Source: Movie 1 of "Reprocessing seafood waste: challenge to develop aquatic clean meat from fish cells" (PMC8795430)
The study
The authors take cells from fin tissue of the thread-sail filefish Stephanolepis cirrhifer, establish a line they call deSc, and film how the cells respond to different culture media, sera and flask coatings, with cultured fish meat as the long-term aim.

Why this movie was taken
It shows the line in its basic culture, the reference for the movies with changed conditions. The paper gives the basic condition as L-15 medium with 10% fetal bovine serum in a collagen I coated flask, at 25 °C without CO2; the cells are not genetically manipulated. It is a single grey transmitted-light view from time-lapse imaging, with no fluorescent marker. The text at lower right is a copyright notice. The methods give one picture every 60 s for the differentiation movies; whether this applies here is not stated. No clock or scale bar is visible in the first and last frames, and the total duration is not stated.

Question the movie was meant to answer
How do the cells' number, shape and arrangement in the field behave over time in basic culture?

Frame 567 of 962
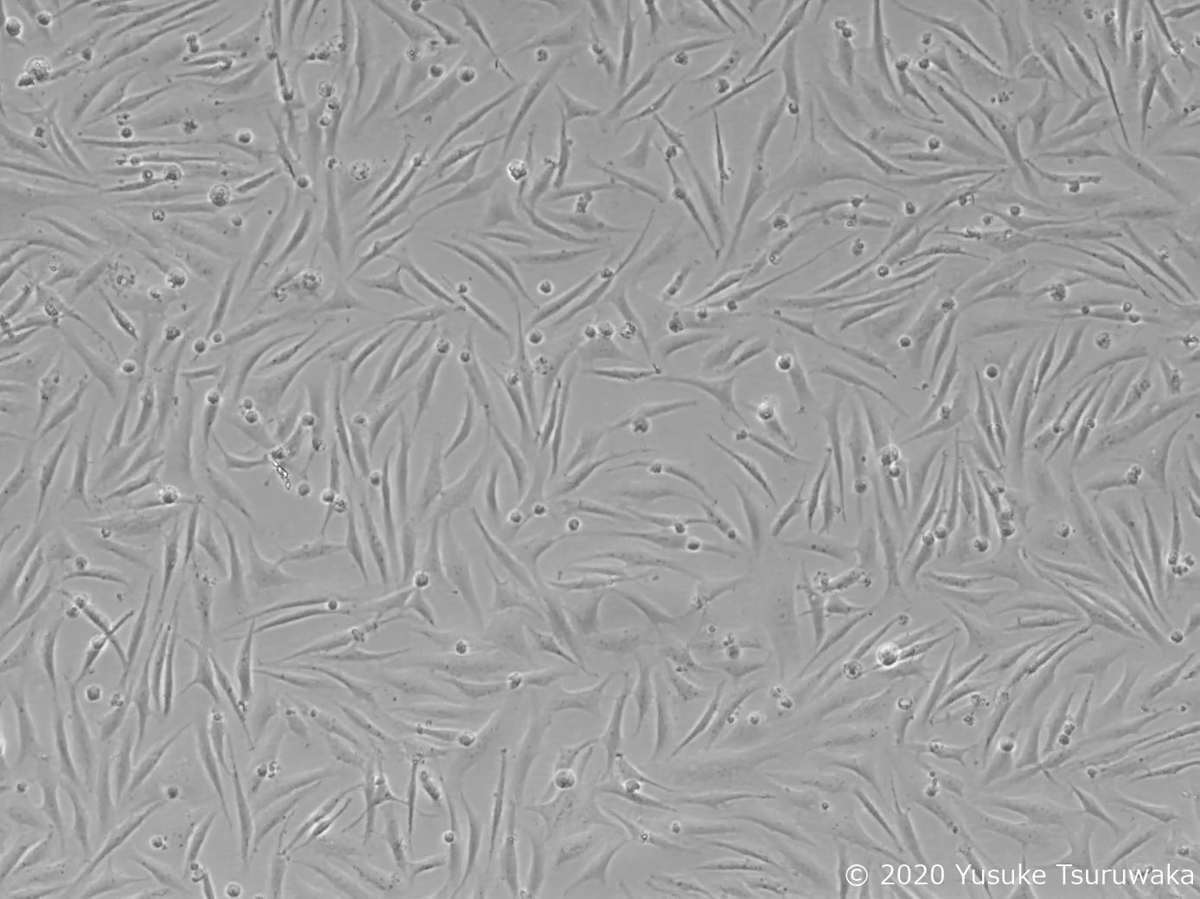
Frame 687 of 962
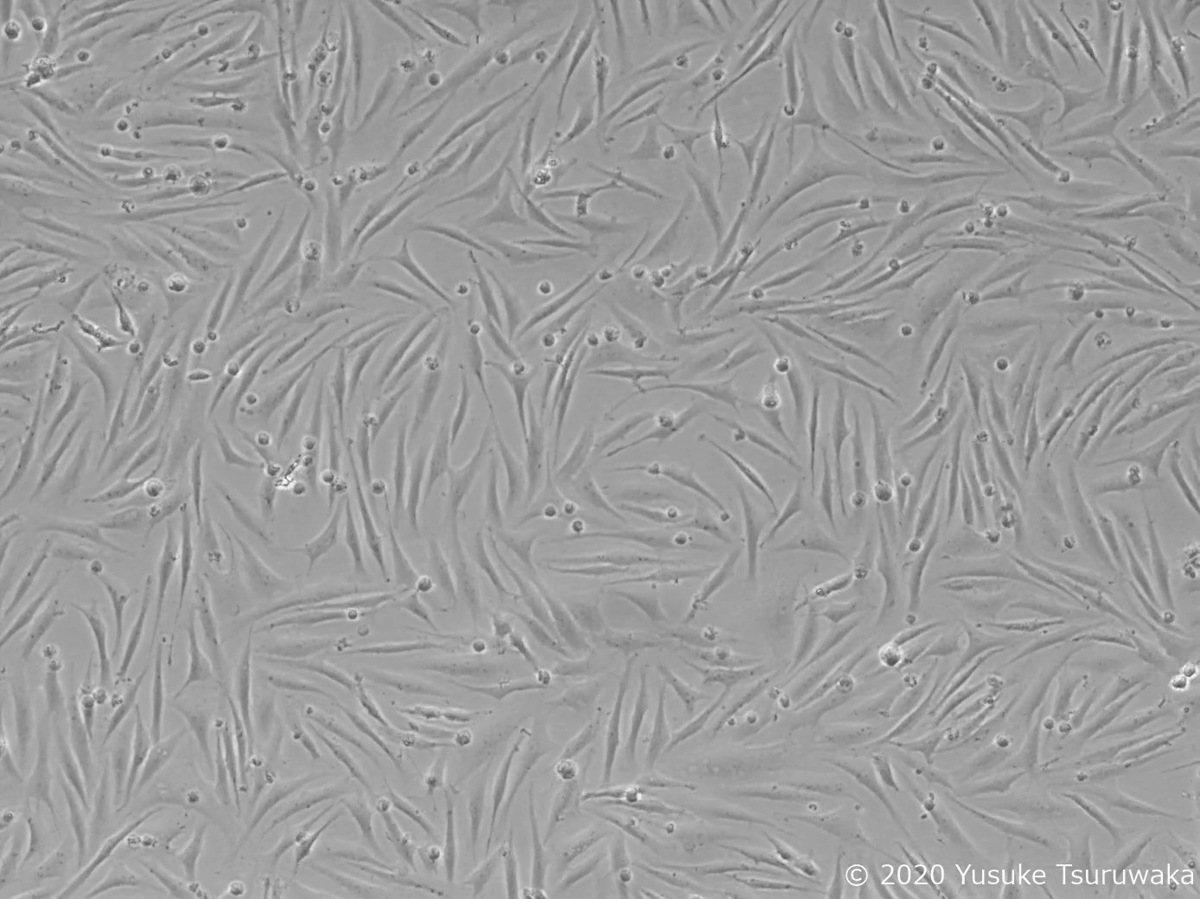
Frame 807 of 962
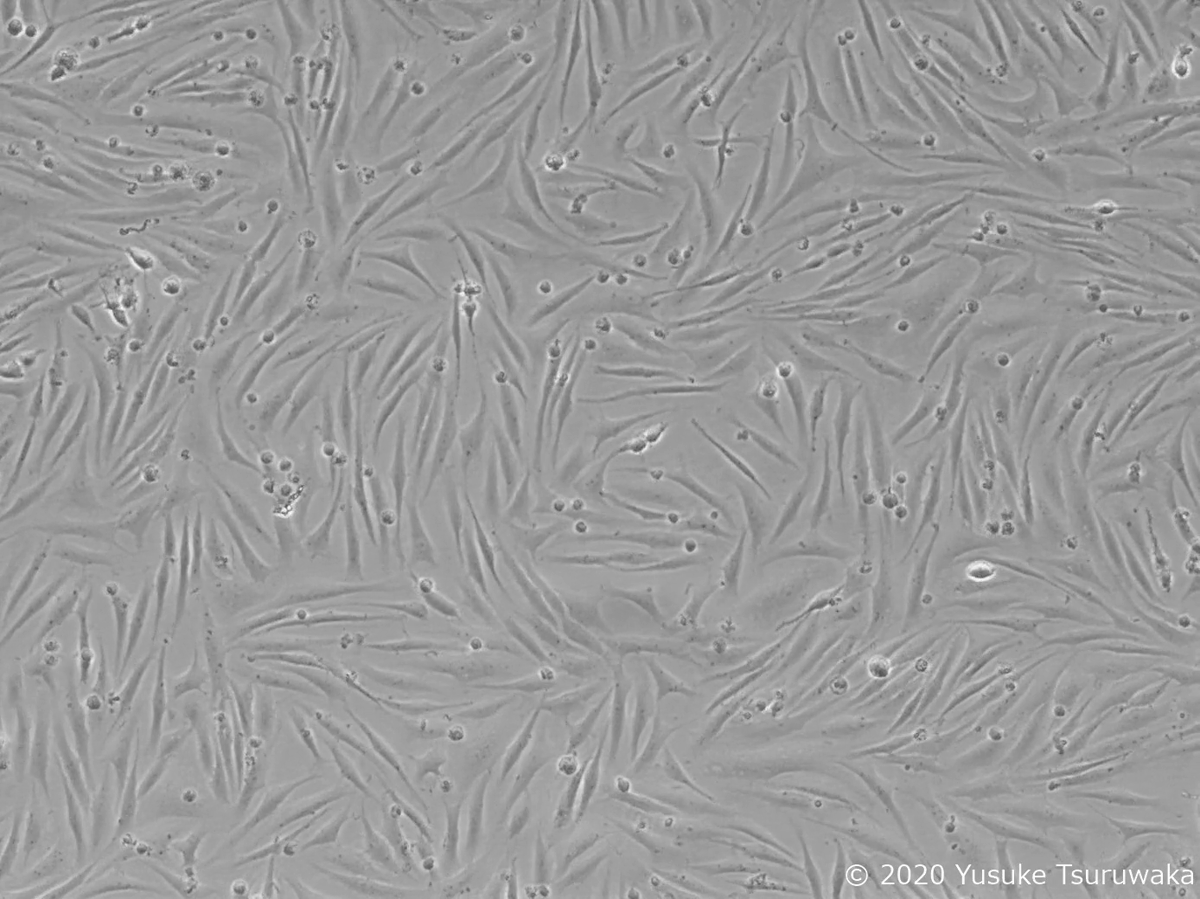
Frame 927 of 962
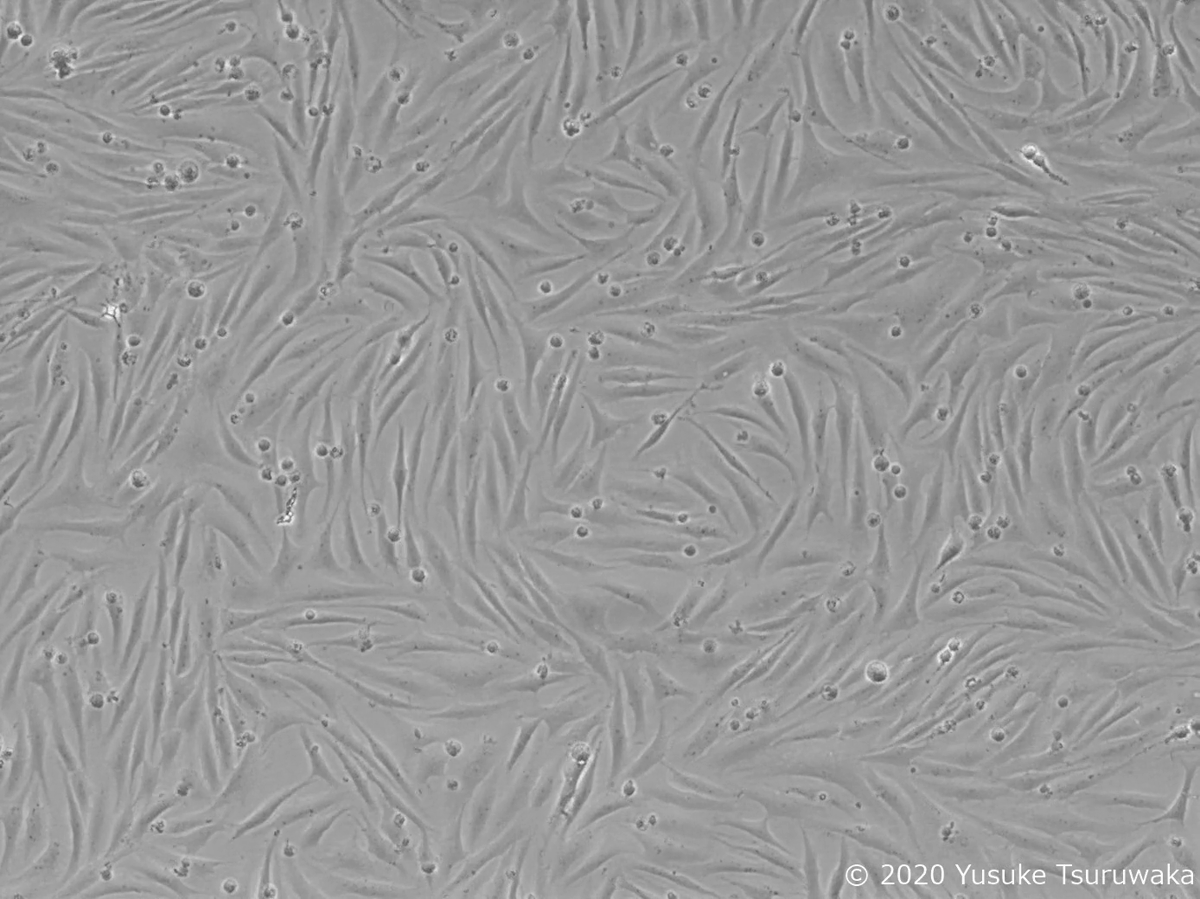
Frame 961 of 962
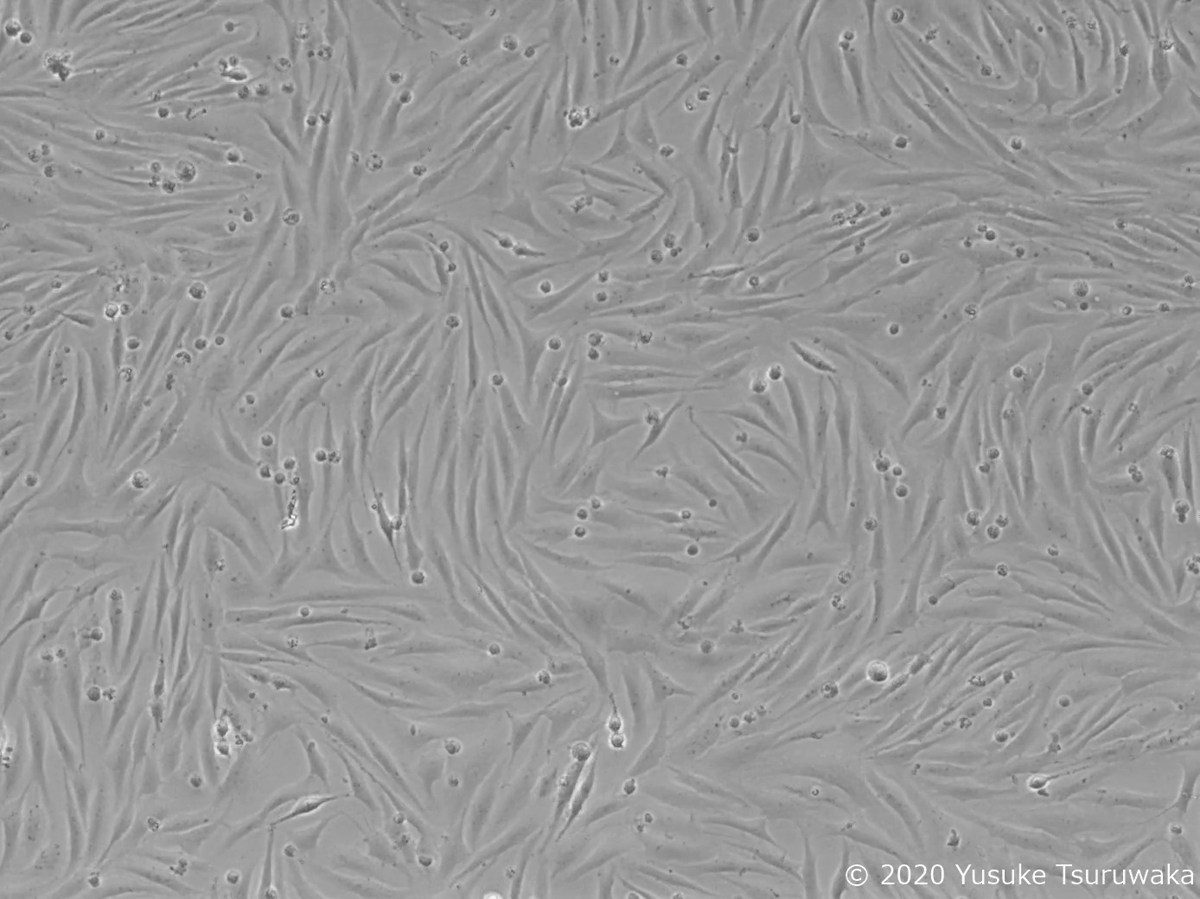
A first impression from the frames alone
Dividing cells keep the stream axis through incomplete rounding and tethered tails. Seen: dividing spindles become bright ovals rather than full spheres, often keep a thin tail, and give two bodies in line with the stream. The earlier tracking of 70 divisions gave a median of 13 degrees from the parent's previous long axis. Known: other cells orient the mitotic spindle by shape memory and retraction fibres. Inference: a crowded filefish layer may add cells without losing alignment because daughters are placed in existing lanes. This could matter for aligned cultured tissue. The alternative is that neighbours simply confine the daughters, with no internal axis memory.

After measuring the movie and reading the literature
Fish cells divide while keeping their long shape
In this filefish fin cell line most of the dividing cells measured never became full spheres, and the two daughters usually appeared along the mother's own former long axis, even where neighbouring cells pointed another way.

What cannot be told comes first. This movie has no spindle or adhesion marker and no perturbation, so the mechanism is untested. The tissue-level idea, that such divisions keep the layer aligned, was tested and not shown: local order around divisions hardly changed, and not differently from random sites (p=0.26).

What is seen is clear. Cells in culture usually round into spheres before dividing, but most measured here did not. A flat spindle thickens, brightens into an oval, often keeps a tail, pinches into two bodies in line and flattens again. A detector checked by eye gave 77 divisions, 76 measurable. On 39 faithful outlines the roundest aspect ratio had a median of 1.52, and only one fell below 1.1. At least one tail was visible at cleavage in 58 of 76.

Daughters lie along the mother's earlier axis. In 66 clean events the median difference was 4.5 degrees, with 64 of 66 under 20 degrees even without my one hand correction; shuffled mothers give 44. Reading the mother's axis up to 68 frames earlier gives the same answer. The ten events excluded for debris or an unclear mother include three misses of 37-66 degrees; with them the median is 4.8.

The main rival was that neighbours guide daughters. Where mother and neighbours differed by more than 20 degrees, division was nearer the mother in 20 of 20 events with flanking neighbours, 20 of 23 with a full ring, and 10 of 12 with the closest flanks. The mother's axis therefore dominates, though not in every case under every definition. Muscle-like cultures gave 9 of 9 and fat-forming cultures 5 of 5, but the first had rounder cells and 4 of 27 divisions more than 20 degrees off.

The observation is confirmed; the interpretation is partly supported. 'Memory' overstates it for most cells, since the shape is mostly still there: the simplest account is the long-axis rule in a cell that stays long.

The source paper, including Figs 1-5 and the supplement text, reports no division axis or rounding. The principle is known. The nearest paper opened describes 'isomorphic' mitosis, with human endothelial cells rounding in plain 2D culture; in another, 8% of cancer cells stayed elongated on 2D. What is left as new is the setting: one untreated fish line on a flat flask, with mother and neighbour axes separated. The next tests are labelled spindles, severing one tail, and controlled density.

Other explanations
1) Neighbours confine and align daughters (about 0.1 as sole cause of the axis). For: parent and neighbours usually agree (median 11.9 deg apart); neighbours were nearer in 3/23 and 2/12 discordant cases. Against: parent nearer in 20/20, 20/23 and 10/12; no lean toward neighbours; same rule in sparser Movies 2 and 5. Confinement as the cause of incomplete rounding remains untested: Movie 2 cells look rounder, but density, medium and brightness also differ.
2) True memory in rounded cells through retraction fibres or cortical cues (about 0.07 as main route). For: tails persist; rounder cells were not significantly less accurate (p=0.12, n=36). Against: few cells are round. Body and tail cues share an axis here and cannot be separated.
3) Measurement artefact (about 0.03). Detector favours bright, rounder events, which works against the shape finding. Parent and division axes come from different times; parent windows up to 68 frames earlier give 3.6-4.2 deg; shuffling gives 44 deg. One reader clicked the daughters, with no second scorer.
4) Dying or detaching cells: excluded, as two bodies separate and flatten.

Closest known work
Nearest: PMC7619237 (opened), 'isomorphic' division. Same: elongated mesenchymal-like cells keep interphase shape through mitosis. Differs: its human endothelial cells in plain 2D culture rounded (AR about 1), and elongated division needed blocked rounding or 2.5D/3D settings; focus is unequal daughters. Left as new: untreated fish fin cells on a flat coated flask doing this, with mother and neighbour axes separated.
PMC4872764 (opened): HT1080 elongated in >75% of divisions in 3D collagen, 8% on 2D; mitotic long axis predicts division (R2 0.993).
PMC12193269 (opened): prometaphase axis beats interphase axis in HeLa and NIH/3T3.
PMC7521479 (opened): cortical patterning aligns spindles to the interphase axis without adhesive memory.
PMC10372565 (opened): fibroblast layers with defects; shape-dependent division rate. Passages read give no division angle against neighbours.
PMC4910015, PMC7614879 (abstracts only): adhesion geometry and retraction fibres guide the spindle.
Searches for fish lines or aligned layers with measured division axes found no match.

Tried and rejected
Automatic two-peak division finder dropped after overlays showed it picking halo edges and debris (its 12.3 deg median, and only 66% under 30 deg, not used). Ten events excluded for debris or no visible parent; their angles are reported. Neighbour noise as the reason for parent winning: the axis changes 1.2 deg between halves of its window, and coherent subsets agree 17/17, but other neighbour definitions give 20/23 and 10/12 rather than unanimity. Benefit to order: tested, not shown. Density effect in Movie 1: not testable with 4 early divisions. Tail angle was not separated from body angle. Event 16 had no clear two-body frame and was not measured.

